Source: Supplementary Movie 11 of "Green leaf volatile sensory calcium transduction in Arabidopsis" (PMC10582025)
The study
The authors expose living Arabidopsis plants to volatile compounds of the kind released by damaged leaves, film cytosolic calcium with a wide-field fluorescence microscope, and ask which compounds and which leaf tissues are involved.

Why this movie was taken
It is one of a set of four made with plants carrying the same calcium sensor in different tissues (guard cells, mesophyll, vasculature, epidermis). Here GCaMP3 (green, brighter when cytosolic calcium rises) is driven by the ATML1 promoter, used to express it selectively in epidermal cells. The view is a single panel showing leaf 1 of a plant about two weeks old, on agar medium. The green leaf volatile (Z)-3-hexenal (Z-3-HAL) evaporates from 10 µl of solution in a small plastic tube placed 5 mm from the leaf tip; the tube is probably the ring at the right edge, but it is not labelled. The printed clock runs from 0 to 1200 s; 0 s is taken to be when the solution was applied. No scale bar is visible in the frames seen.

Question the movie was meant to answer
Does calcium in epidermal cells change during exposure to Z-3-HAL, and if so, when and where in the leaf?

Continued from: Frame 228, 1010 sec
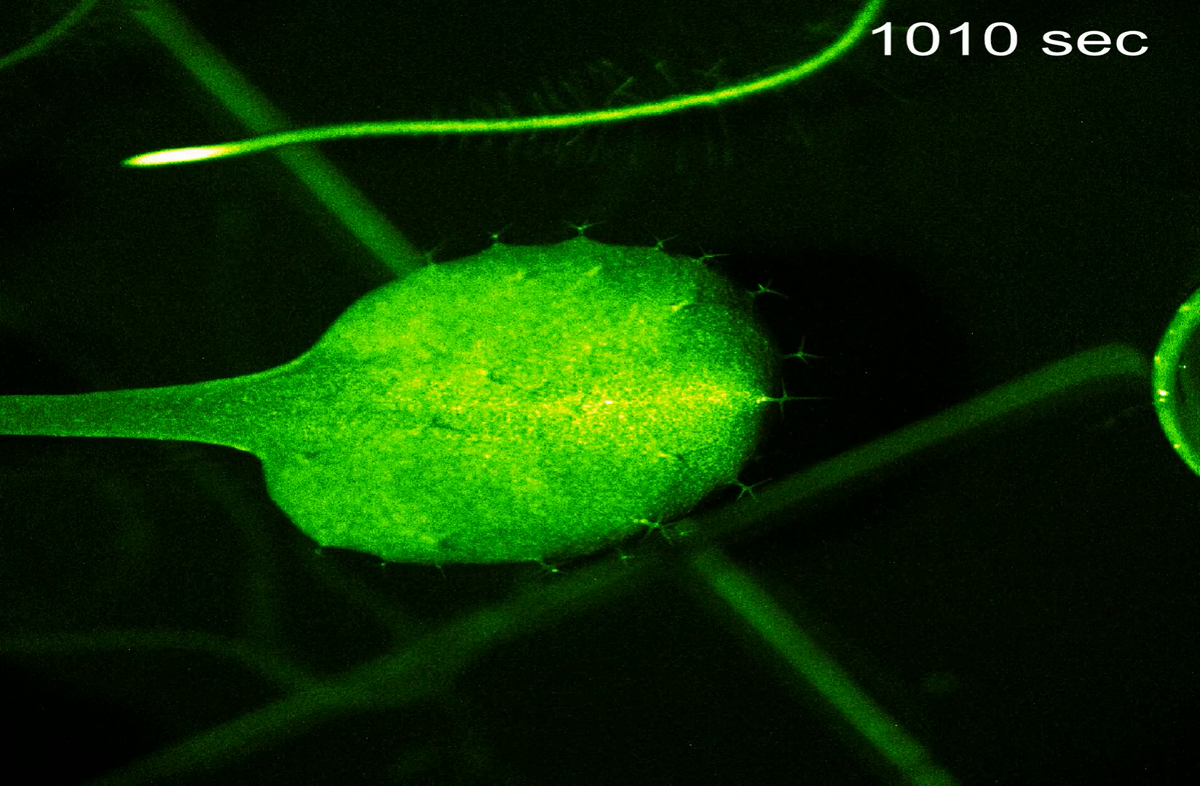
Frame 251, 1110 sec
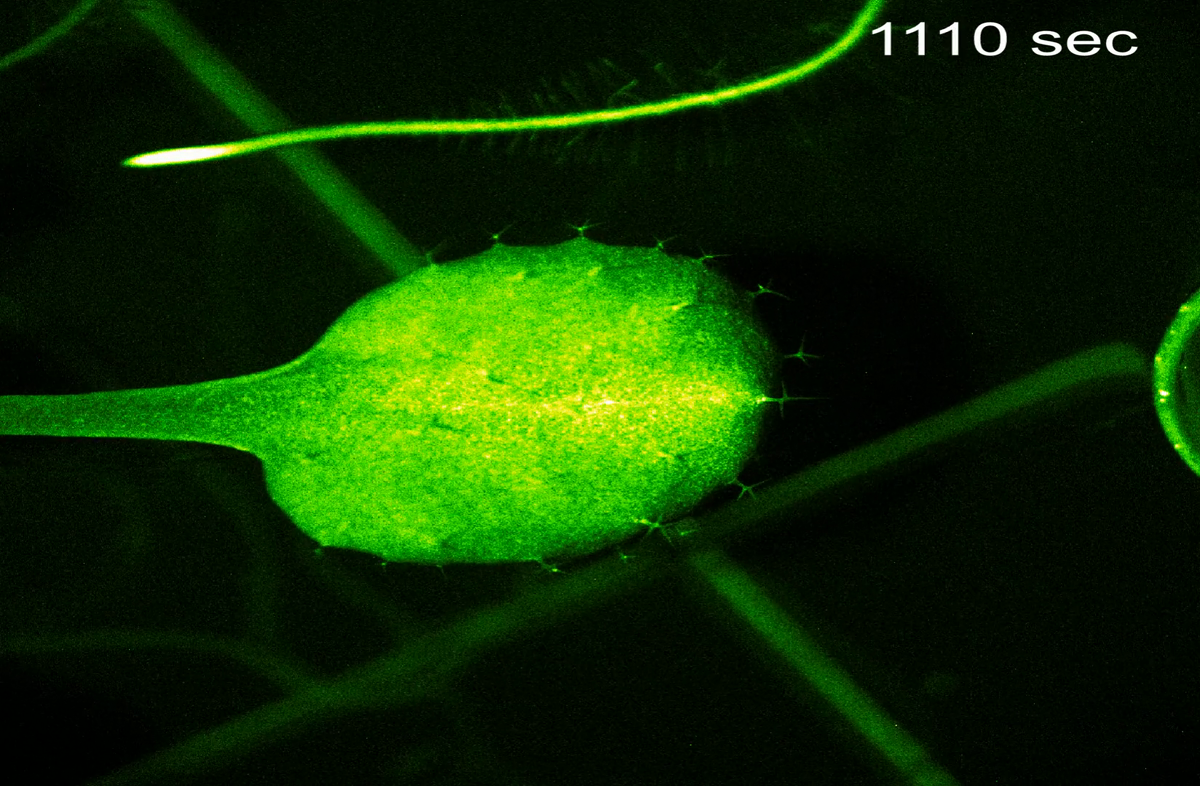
Epidermal signal is still climbing after more than 18 minutes of exposure, with no recovery. GCaMP3 rises gradually through the interval, by a sixth at the basal midline and about a tenth on the flanks and at the tip, with a hint of slowing in the last half minute. More bright specks fill in beside the midline. The strongest zone therefore broadens in place, with no front advancing into the petiole. This again fits more cells crossing their own thresholds.

The petiole has gained only about two-fifths since rest, similar to the thick roots, while the blade has gained several-fold. Its epidermis may receive less vapour, respond less or, being farthest from the source, simply lie behind the slow gradient. Known differences in stomatal density and cuticle between leaf regions could contribute, but neither is visible here.

The thin root's tip is close to display saturation over much of its length, so further gain there is hard to see. Its small, cytoplasm-rich cells, with an active ATML1 promoter, would concentrate sensor, so its brightness need not mean higher calcium than in the largely vacuole-filled pavement cells.

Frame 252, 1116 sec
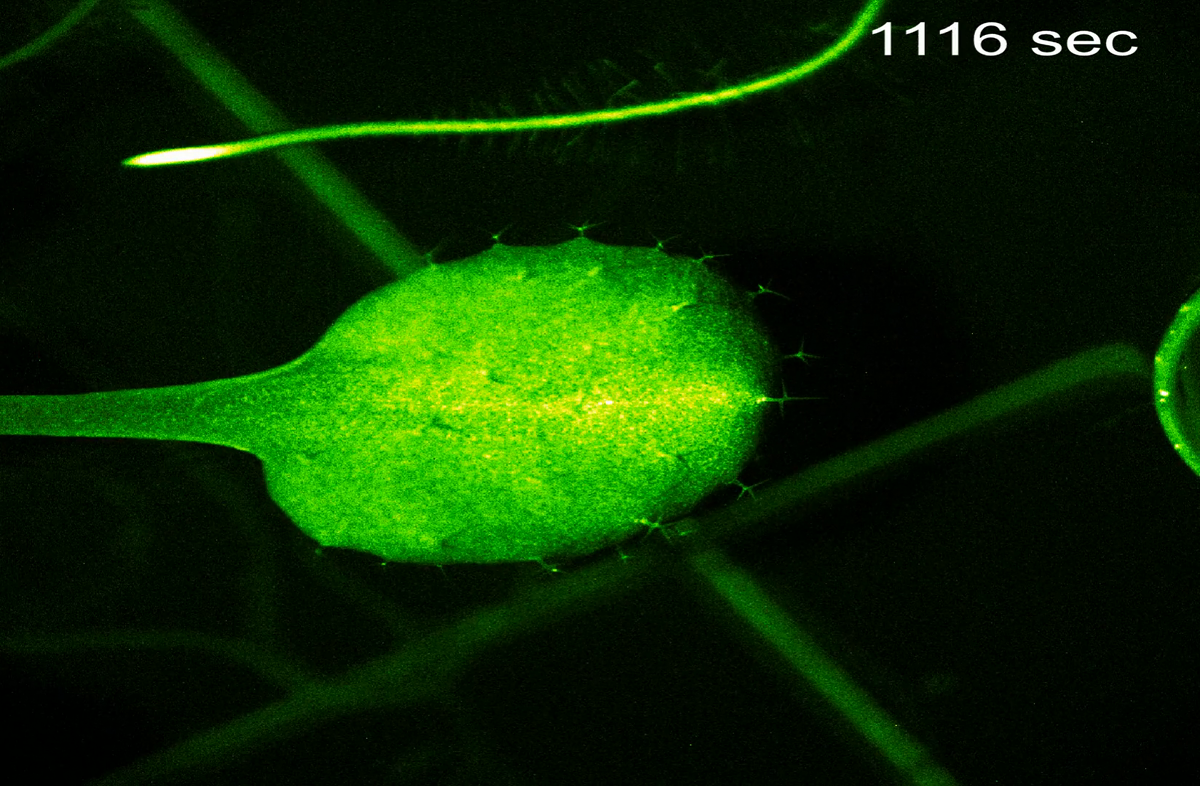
Epidermal calcium is probably unchanged at 1116 s, although the whole picture darkens. GCaMP3 signal falls by 6 to 10% over the midline, flanks and shoulders in one frame, and the presumed tube falls by a tenth, with the petiole, thick roots and bare agar also dropping. The brightest specks beside the midline keep their places. A fall shared with plastic and agar comes from illumination or detection, not from thousands of pavement cells pumping calcium out in step. Real recovery would be staggered between cells and last over many frames.

The slow gain before this frame built up while the tube stayed level, so it was a change in the plant. Brightness after this step has to be compared with the new, lower level, not with 1110 s. Nothing here shows that the epidermis has reached a plateau, where entry and removal would balance at a raised level, or that it has begun to return to rest.

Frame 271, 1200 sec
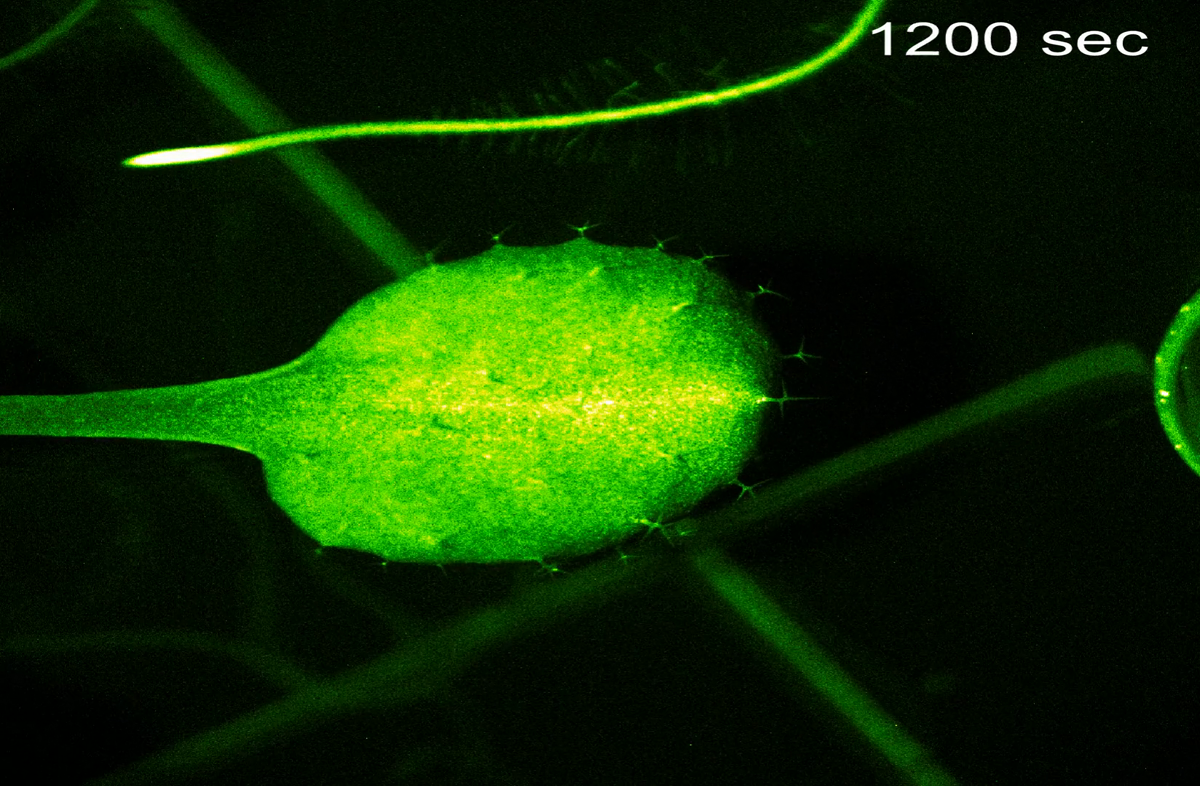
Epidermal signal is still rising when the movie ends at 1200 s, with no sign of a plateau. After the drop in illumination at 1116 s, GCaMP3 resumes its climb at once and gains about 7 to 12% everywhere in the blade, most along the basal midline, while the thick roots and presumed tube hold steady. The basal midline is now catching up with the tip, and the response fades toward the petiole. Late-responding cells are probably still reaching an effective dose, and none visibly returns to rest.

Over the whole exposure the midline has brightened about five- to six-fold, the flanks about four-fold, the shoulders and distal margin about three and a half-fold, and the petiole only about one and a half-fold. The response was weak and tip-biased before five minutes, clear by seven, and spread slowly to the base. That delay fits vapour reaching pavement cells through stomata and inner tissues, though slow cuticle entry remains possible.

The late glow between labelled cells in the guard-cell and vein lines has the same tip-to-base order, so this signal may include autofluorescence or injury. Without a sensor-free leaf, a solvent-only leaf or a recovery phase, the movie alone cannot settle that or prove that hexenal caused the rise.

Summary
Epidermal cells keep cytosolic calcium low by pumping it into stores and the wall. GCaMP3 brightens when entry or release outpaces that removal. A step at 30 to 75 s came with sharper focus. A faint, tip-biased drift began at about 170 s, became a clear rise between 300 and 404 s, and then climbed steadily to 1200 s without recovery. It moved as a slow gradient: a 50% gain reached the distal midline at about 450 s, the basal midline at 645 s and the petiole junction near 790 s. The midline ended about five- to six-fold above rest, the flanks about four-fold and the petiole about one and a half-fold. The dark distal margin rose early and about three and a half-fold. Sudden dips at 254 and 1116 s were shared by the tube and agar, so they were not biology.

This slow, grainy build-up in place fits cells responding separately as dose accumulates, better than a fast wave. Vapour may reach them through stomata and inner tissues, but slow cuticle entry, or relay from tissue beneath, remains possible.

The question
Partly answered. The signal from the epidermal line certainly rises during exposure, weakly before five minutes, clearly by seven, first near the tip and along the midline and later across the blade. The level tube and the small gains of petiole and thick roots exclude brighter illumination.

Whether all of it is epidermal calcium is uncertain. In the companion guard-cell and vein lines, tissue between the labelled cells also glows late, with the same tip-to-base order, reaching about three- to four-fold near the tip, and trichomes brighten. Stray sensor expression or growing autofluorescence could explain that, so the late phase here may be mixed. In those plants veins, mesophyll and guard cells near the tip responded at about 65 to 120 s and the base by about two to four minutes, so the epidermis is the slowest of the four. There is no solvent-only or sensor-free leaf here, and one leaf gives no absolute calcium level.

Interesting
First, the thin root brightens as early as the distal blade, almost together along its visible length, its shaft more than seven-fold and its tip more, and root hairs become visible along it. ATML1 is active in the outermost root meristem cells (PMC7913478), so root cells may sense the vapour directly, though autofluorescence or a signal from the shoot remain possible. Confidence is moderate; the root hardly moved. Solvent controls, a sensor-free root and vapour confined to leaf or root would test this.

Second, the midline zone overtakes the tip and later extends along the basal midline, although the basal midline started later than the shoulders beside it. Tissue around the midrib, or water pores of a hydathode at the tip, might admit or relay the signal. The pattern is clear; the explanation is a guess. Sealing the tip, or moving the source to the side, would test it.

Third, the margin between trichomes draws in slowly, and the blade narrows by about 2%. Pavement cells may be losing turgor from early injury. In Arabidopsis, ten minutes of Z-3-hexenal vapour at 40 nmol per cm3 or more lowers photosystem II efficiency, and a high dose later causes lesions (PMC3340338). Confidence is low, because curling could do this and the dose at this leaf is unknown. A viability dye, a sensor-free leaf and removal of the vapour would separate injury from signalling.

